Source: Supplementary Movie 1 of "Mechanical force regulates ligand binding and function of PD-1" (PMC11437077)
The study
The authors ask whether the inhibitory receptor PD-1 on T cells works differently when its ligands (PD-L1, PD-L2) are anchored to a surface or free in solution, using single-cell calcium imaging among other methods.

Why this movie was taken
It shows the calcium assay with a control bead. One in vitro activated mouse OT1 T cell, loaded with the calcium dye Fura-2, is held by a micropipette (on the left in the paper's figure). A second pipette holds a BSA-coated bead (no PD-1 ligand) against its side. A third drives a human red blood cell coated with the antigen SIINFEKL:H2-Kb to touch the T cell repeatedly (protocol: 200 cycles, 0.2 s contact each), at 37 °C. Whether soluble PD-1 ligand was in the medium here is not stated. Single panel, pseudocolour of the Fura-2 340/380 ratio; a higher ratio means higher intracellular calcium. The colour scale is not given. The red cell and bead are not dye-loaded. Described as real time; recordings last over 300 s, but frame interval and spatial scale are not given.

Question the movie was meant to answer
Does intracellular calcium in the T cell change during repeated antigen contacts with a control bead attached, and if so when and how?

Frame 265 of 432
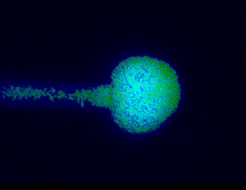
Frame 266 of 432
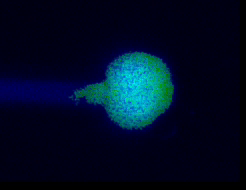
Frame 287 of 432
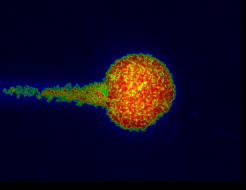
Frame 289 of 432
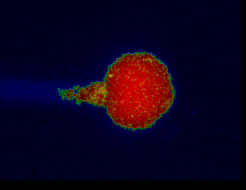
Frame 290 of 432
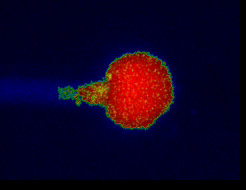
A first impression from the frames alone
Two brief position or focus jolts each occur just before a calcium step. Seen: in frame 265 the cell shifts away from its pipette and the dim tongue becomes measurable to the edge of view. It recovers at 266, and by the notes the third rise starts at about 268 after a very long quiet spell. In 287 the strand becomes measurable again with an image shift, as the ratio turns up from the 284 level, and by 289 the body is almost uniformly high. The notes treated these shifts as nuisances. Inference: a displacement toward the red cell could give one unusually firm or long antigen contact, or tug on membrane and cortex and open mechanosensitive channels. Either could explain why silence ended during unchanged touching. Against this, calcium may already be rising in 287, higher 340 nm signal can itself enlarge the measurable area, and two coincidences could be chance.

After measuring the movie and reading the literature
Control bead shifts just before one calcium rise
In one T cell, 1 of 8 calcium rises came three frames after an abrupt shift of the held control bead and cell; the second reported jolt was small and no earlier than its rise, the other six rises had no jolt, and whether the shift caused anything is untested.

The count speaks against a general rule. In this one cell, 1 of 8 calcium rises has a jolt 1-3 frames before it, and 1 of the 2 reported jolts precedes its rise. The tests a causal claim needs (deliberate bead steps, antigen-free red cells, a channel blocker, more cells) cannot be run from these files.

What is seen: in frame 265 the cell moves 7.2 px in the displayed image for one frame, about three times the next largest displacement in 432 frames. The control bead's faint ring and a nearby speck jump 8-10 px and settle about 4 px left and 5 px lower. Relative to the cell, the speck shifts lastingly by about 7 px, the largest step among 279 testable frames. Moving a whole frame during registration cannot do that. Two cautions: after correcting for the registration borders the cell's own motion is 4.9 px, hardly above several frames without rises, and frame 265 is slightly brighter than its neighbours, though edge sharpness is unchanged.

Calcium followed. Hue stays flat through 267, starts to change at 268 and is near its extreme by 270.

The second jolt does not hold up. Frame 287 is offset 1.9 px, speck and pipette lines move about a pixel, and the ratio has already risen in that frame. The strand looks longer because it is brighter and crosses the display threshold (inferred).

The other six rises had under 0.8 px of displacement beforehand. A bead-cell step of 3.3-3.7 px at 197-200, and larger gradual pipette-cell changes at 167-200, had no large rise. The strict circular-shift test gives p=0.107 for the two jolts and 0.41 for the ten largest; p falls to 0.009 only if simultaneous events count as preceding.

What is inferred: that the bead pipette was adjusted, slipped or knocked and dragged the cell. What is untested: whether that mattered. The late rise may be chance, may follow a change in unseen red-cell contact, or may be mechanical.

The source paper shows only the geometry, one ratio frame and peak values, and its supplementary figures do not cover this assay. The nearest paper opened, PMC3091878, records bead movement before calcium, but made by the T cell on an anti-CD3 bead. What remains is a caution about this single control movie: one late rise follows an unreported bead shift. The rise at frame 11 already reaches the display maximum by 12, so a peak readout need not be affected.

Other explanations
The first three are rival accounts of the rise at 268 and sum to 100%; the rest concern the jolt.
1. Chance, the rise being driven by ordinary antigen touching (about 50%). For: 7 of 8 onsets have no preceding jolt. Against: 265 is objectively the largest jolt and only 5.6% of frames would qualify.
2. The move changed antigen contact: realignment, or one firm or long touch (about 30%). For: the cell moved right, where the red cell sits in Fig. 2G, and pipette-cell geometry had drifted at 160-205. Against: red cell and contacts are invisible; untested.
3. Direct mechanical effect of the antigen-free bead on channels or cortex (about 20%). For: shear effects on T cells via Piezo1 (PMC8904069); the aspirated tongue had lengthened out of view before 265. Against: ratio flat at 265-267, whereas direct gating should start at once (frame interval unknown); a 3.3-3.7 px bead-cell step at 197-200 had no large rise.
4. Cell-generated push on the bead before calcium, as reported with anti-CD3 beads (PMC3091878) (about 10% for the jolt). Against: one-frame jump, and a BSA bead.
5. Registration error alone (about 5% for 265; likely for 287). Against for 265: bead, cell and strand move relative to one another.
6. Focus or exposure change alone (under 5%): sharpness unchanged, though 265 is slightly brighter.

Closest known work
PMC3091878 (passages opened), nearest: micropipette-held T cell, Fura-2, red-cell probe; the cell pushes an anti-CD3 bead and calcium rises tens of seconds later, weakly correlated (about 0.44). Same: bead movement recorded before calcium in a micropipette assay. Differs: the push comes from the cell, on an activating bead, over many cells; here an abrupt, apparently external shift of a BSA bead in one cell.
PMC6154790 (opened): review of deliberate external forces (pipette shear, BFP push/pull, AFM tip, displaced pMHC bead) activating T cells. Differs: deliberate force, mostly through antigen receptor ligands.
PMC8904069 (opened): shear enhances T-cell activation through calcium and Piezo1; cites pipette-shear calcium influx in single T cells. Differs: flow, with blocker and knockout.
PMC11217425 (opened): aspiration evokes PIEZO1-dependent calcium in red cells and HEK293T. Differs: not T cells.
PMC5660210 (opened): repeated touching of OT1 cells with two probes; reads adhesion. PMC7910839 (opened): AFM plus Fura-2; excludes cells with excessive movement.
Left as new: only the note that this one movie has an unreported bead shift before one rise.
Not opened: PMC10958510, PMC8964638.

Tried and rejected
Circle fits to the cell edge were too noisy (cx noise about 1.2 px, false jolts at 25, 79, 281), so I used the mean of opposing edges. Edge movements at 12, 17, 19 and 34 are mostly mask size changes as the ratio jumps. The fixed-pattern check of the border correction was inconsistent, so absolute motion is not relied on. Hue gradient at 265 and 287 gave no outlying value that would betray 340/380 misalignment. No usable contact rhythm in cell x. Pipette-cell y changes of about 4.6-5.2 px near 167, 184 and 200 exceed the 3.3 px step at 265 and had no large rise; they were mostly gradual, but they count against a simple 'geometry change gives a rise' rule. An apparent speck step of 4.4 px in x near 57-58 did not survive the rule of at least three valid points per side (2.2-2.6 px before onset 56) and overlaps mask swelling.

